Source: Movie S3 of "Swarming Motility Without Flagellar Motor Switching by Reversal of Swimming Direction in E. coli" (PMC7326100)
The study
The authors grow swarms of an E. coli mutant lacking cheY (strain HCB1736), whose flagellar motors do not switch rotation direction, on soft Eiken agar containing the surfactant Tween 20 (0.05%). They track single cells in the crowded swarm and compare them with wildtype.

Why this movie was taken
It is one of three example recordings of individual cheY mutant cells on the swarm plate. A few cells carrying a plasmid for mCherry were mixed with unlabelled cells of the same strain, so only sparse cells are visible. The white signal on black should be mCherry in the cell body; flagella and the unlabelled neighbours are not seen, and no marker tells one cell end from the other. Single panel, epifluorescence, 40x dry objective, 30 °C, 25 frames per second. The printed clock runs from 0.00 to 0.48 s over 13 frames (0.04 s apart). Scale bar 3 µm. Probably the monolayer region of the swarm, but the caption does not say.

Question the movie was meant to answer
How do the position, direction of travel and body orientation of a single labelled cell behave over time in the swarm?

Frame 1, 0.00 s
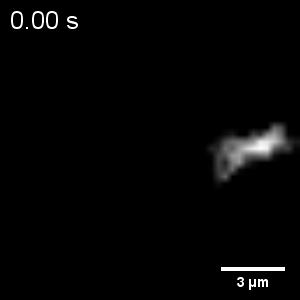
An E. coli swarm is a crowd of rod-shaped cells, each pushed by several flagella that bundle behind it and share a thin fluid film on the agar. Each rotary motor runs on proton flow and normally spins counterclockwise to bundle the filaments. In wildtype, phosphorylated CheY binds the motor and flips it clockwise, so the bundle loosens and the cell tumbles. Without cheY, these motors should keep turning counterclockwise, leaving collisions, neighbours' flows and bundle rearrangements as the likely ways to turn a cell. The experiment asks how far those forces alone can redirect a cell's travel and its body axis, and whether the two stay aligned.

One mCherry-filled cell is in view, surrounded presumably by unlabelled kin we cannot see. Its body spans roughly 4 µm end to end, plausible for a swarm cell, and lies obliquely. Cytoplasmic signal is strong toward one end and faint and splayed at the other; I would guess that the faint end is tilted out of focus or was swinging during the exposure, rather than the rod being truly bent. A single frame gives orientation but not motion, and since neither pole is marked, we cannot yet say which end leads.

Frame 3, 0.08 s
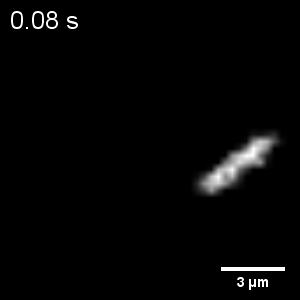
The cell is now travelling, and the end that was faint and splayed is the one leading. Its body centre advances roughly 1 µm in 0.08 s, about 12 µm/s, broadly toward that end. At this scale viscosity stops a cell almost instantly once the push ends, so something must be driving it throughout, probably its own counterclockwise-turning flagellar bundle behind the trailing end. Flow from unseen neighbours could contribute, and one cell's path cannot separate the two.

By 0.04 s the mCherry-filled body is a straight rod about 4.4 µm long, bright along its whole length, which supports the earlier view that it was never truly bent. Tilt or a fast swing both still fit the first frame, so any turn in that first step is uncertain. From 0.04 to 0.08 s the axis barely changes and the cell slows, covering only about 0.4 µm (roughly 9 µm/s). That short step runs some 30° off the axis, but it is small enough for tracking scatter to matter. So far the cell moves head-first only loosely along its body.

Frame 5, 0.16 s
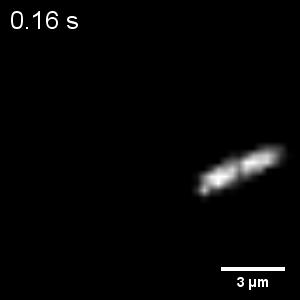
The cell has nearly stopped advancing and is being turned about its front. Its long axis swings about 12° in 0.08 s: the leading end stays almost in place while the trailing end sweeps sideways by roughly 0.6 µm. The body centre eases forward and then slips back by about the same amount, so its net shift is only about 0.3 µm, mostly across the axis rather than along it.

Thermal jostling would probably turn a rod this long only a few degrees in that time, so an active push is more likely, although tracking scatter accounts for some of the change. A held front with a swinging rear fits the cell butting against an unseen neighbour while thrust or flow pushes its back end aside. A splayed or rearranging flagellar bundle near the rear could also do it, without any motor reversing. The movie cannot separate these.

The dim mid-cell band in the mCherry signal, absent 0.04 s earlier, appears far too fast to be a new division septum; coarse sampling is more likely.

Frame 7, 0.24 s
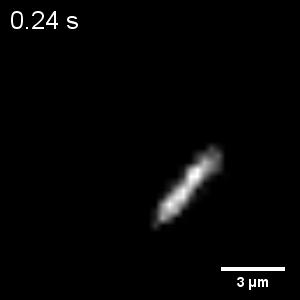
The cell is under way again, covering about 2.5 µm in 0.08 s. That is about 30 µm/s, well above its early pace and plausible for a swarming E. coli. Its flagellar thrust has probably recovered now that an obstruction has cleared, perhaps helped by neighbours moving the same way. The same end leads as before the stall, so the pause has not ended in a reversal.

The restart is close to lengthwise, with the path within about 10° of the axis; then travel and body part. The body turns only about 5° at first and about 20° in the second step, while the path stays nearly straight, so by the end the two differ by roughly 30°. The front advances close to the axis, while the rear swings outward by more than a micrometre. This suggests a sideways push at the rear, from a neighbour, local flow or an off-axis bundle. The faint, broadened rear would fit blur from that swing, though tilt is possible.

The mCherry gap at mid-cell has gone, further evidence that it was no septum.

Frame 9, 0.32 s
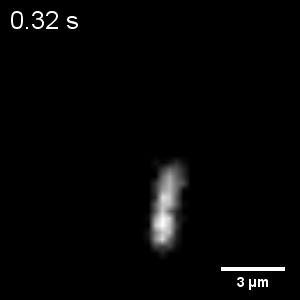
The swarm is now turning this cell hard while it keeps travelling. Its axis rotates about 30° in 0.08 s, roughly 8° and then more than 20°. That approaches the pace of a free-swimming wildtype tumble, which averages about 60-70° (PMC8291660), yet the cell lacks CheY and should have no clockwise motor to start one.

The cell has slowed to roughly 16-19 µm/s but never stops, so its bundle is probably still pushing. In the faster step the rear travels about 1.3 µm, mostly sideways, while the front moves on and about half a micrometre the opposite way. This again points to a sideways force near the rear, from a neighbour, local flow or an off-axis bundle. The faint, broad rear at 0.32 s fits blur from that sweep.

The path first bends round to lie within about 10° of the body, then falls behind as the turn speeds up, leaving the two some 35° apart. Inertia is negligible here, so this is not coasting; something must keep pushing the cell across its axis.

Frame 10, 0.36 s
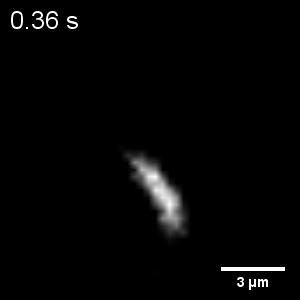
The swarm cell now turns harder than at any point so far, and it gives ground instead of advancing. Its axis swings about 40° in 0.04 s, assuming the smaller rotation. That is far beyond thermal jostling and fast even beside a free-swimming wildtype tumble. The former rear sweeps about 1.4 µm sideways and the former front about 1 µm the opposite way, so the body now pivots near its middle, more like a twist than the earlier pushes at the rear.

The body centre shifts roughly 0.7 µm toward the former rear, close to the axis. The cell has thus backed up without turning end over end. Wildtype E. coli can back out this way when its filaments change shape and bundle on the other side (PMC7522084), normally after motors switch direction. Without CheY, a shove from unseen neighbours is possible. A rearranged bundle is at least as plausible: in companion recordings of this mutant, labelled flagella splay apart and regather, and a cell in a sparse water layer reverses without a crowd. One step cannot tell a brief recoil from a true reversal; continued travel this way would favour reversal.

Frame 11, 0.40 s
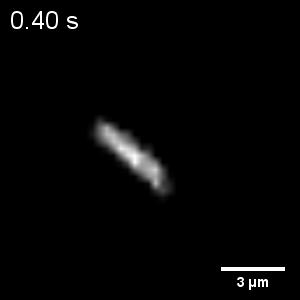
The swarm cell is now driven lengthwise, in the direction it had begun to back. Its centre moves about 2.2 µm in 0.04 s, roughly 55 µm/s and the fastest step so far. Both ends move about the same distance, and the path lies within about 10-15° of the axis. The turn has eased to about 17°.

Thrust along the axis fits a working bundle behind the trailing end. The speed, though, is high for E. coli swimming alone, since swarmers moved to liquid average about 25 µm/s (PMC6426603), so neighbours moving the same way probably carry the cell too. A single step cannot divide the two contributions.

True reversal would require the pole now leading to be the former rear. Unmarked poles and the large swing just before leave that assignment dependent on assuming the smaller rotation, so this dash alone does not prove one. It does show that strong travel along the axis can return within 0.04 s, presumably without any motor switching.

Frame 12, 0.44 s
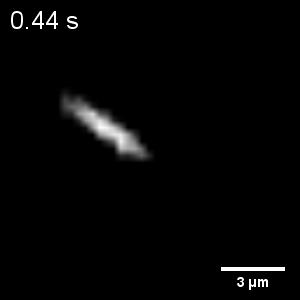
The swarm keeps this cell running lengthwise. Its centre covers another 1.8 µm or so in 0.04 s, about 45 µm/s, with the path within roughly 5-10° of the body axis. Two fast steps in succession, close to a body length in total, make a momentary kick or tracking error less likely. With inertia negligible, propulsion or flow must be sustaining the run; probably the cell's own bundle is pushing within a stream of neighbours moving the same way.

Its axis still turns about 7°, while both ends travel similar distances and the path lies nearer the previous axis. The body is therefore still easing round while being carried along, far more gently than in the swings before 0.36 s.

The continued travel argues against a brief recoil at 0.36 s. It favours a lasting reversal, provided the poles were matched correctly through that large turn. Flagella are not visible here, but in companion recordings of this mutant they leave one bundle and regather to push the other way, so lack of CheY does not rule this out.

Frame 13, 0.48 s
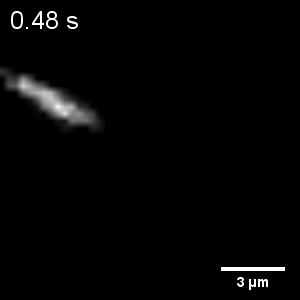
The swarm cell is still running lengthwise, now faster than at any earlier point. Its body centre moves roughly 2.8 µm in 0.04 s, about 70 µm/s, and its trailing end covers a similar distance. The faint leading tip just reaches the edge of the view, too little to change the estimate much. The axis turns only about 6°, and the path lies within a few degrees of it.

That pace is well above what E. coli usually manages alone, so a stream of unseen neighbours is probably carrying the cell while its own bundle pushes. Travel lined up with the body fits both.

Three fast steps in one direction make a brief recoil at 0.36 s unlikely. A lasting reversal still depends on the poles having been matched correctly through that turn. In this one cheY cell, travel and body axis parted most clearly during the fast rear swings, then rejoined as it backed up and ran, presumably with no motor switching.

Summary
In an E. coli swarm, counterclockwise-turning motors bundle flagella and push each cell through a thin crowded film. Without cheY, motors should not switch, so collisions, neighbours' flow and bundle rearrangement are the likely ways to turn a cell. One mCherry-filled cell first travels at about 12 µm/s, slowing (0-0.08 s). It then nearly stalls, its front held while its rear swings about 0.6 µm (0.08-0.16 s). It resumes, same end leading, at about 30 µm/s, and its rear swings the other way (0.16-0.24 s), then slows to 16-19 µm/s while turning another 30° (0.24-0.32 s). By 0.36 s it has swung about 40° more in a single frame, pivoting near its middle, and shifted backward. From 0.36 to 0.48 s it runs lengthwise at roughly 45-55 and finally about 70 µm/s, apparently with its former rear leading. Its own thrust plus neighbours' flow is the probable drive, but neither neighbours nor flagella are visible.

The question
The movie answers partly: it describes one cell well, but not its causes or how typical it is. Position changes unevenly, from near-stall (0.08-0.16 s) to sustained run (0.36-0.48 s). Early steps are too short to fix a heading within tens of degrees. Travel follows the body to about 10° when the cell restarts (0.16-0.20 s) and between swings (0.24-0.28 s), but separates by up to 30-35° in the two fast rear swings ending at 0.24 and 0.32 s. It lies within about 15° of the axis by 0.40 s, then a few degrees by 0.48 s. Body axis is therefore a poor guide to heading while the cell is being turned fast. Between 0.32 and 0.40 s heading changes sharply, probably by reversal, though unmarked poles leave this inferred. Comparison with wildtype needs many tracks.

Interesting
First, the cell appears to reverse at 0.36 s without CheY. Companion recordings of this mutant also show reversals, one in a sparse water layer, and labelled flagella that splay and regather to push the other way. Bundle rearrangement is therefore a good candidate, with a shove from neighbours as a possible trigger. Confidence is moderate: matching the poles the other way needs about 140° of rotation in 0.04 s. Test with a pole marker, labelled flagella and faster imaging.

Second, the final 70 µm/s exceeds solo swimming (about 25 µm/s for swarmers in liquid, PMC6426603), suggesting transport by a stream of neighbours. A companion swarm cell also reaches about 60 µm/s both before and after reversing, while the water-layer cell makes roughly 20-40. I am fairly confident in the speed, less in the cause. Test by imaging all neighbours alongside labelled cells and subtracting the local flow.

Third, from 0.16 to 0.48 s the body turns about 125-130° in one sense, even as travel reverses. A local swarm vortex could do this, but the sparse water-layer cell also turned about 110° in one sense around its reversal, so rebundling flagella may turn the body by themselves. Confidence is low from one cell. Test by comparing turning sense with local vorticity and with bundle position across many cells.

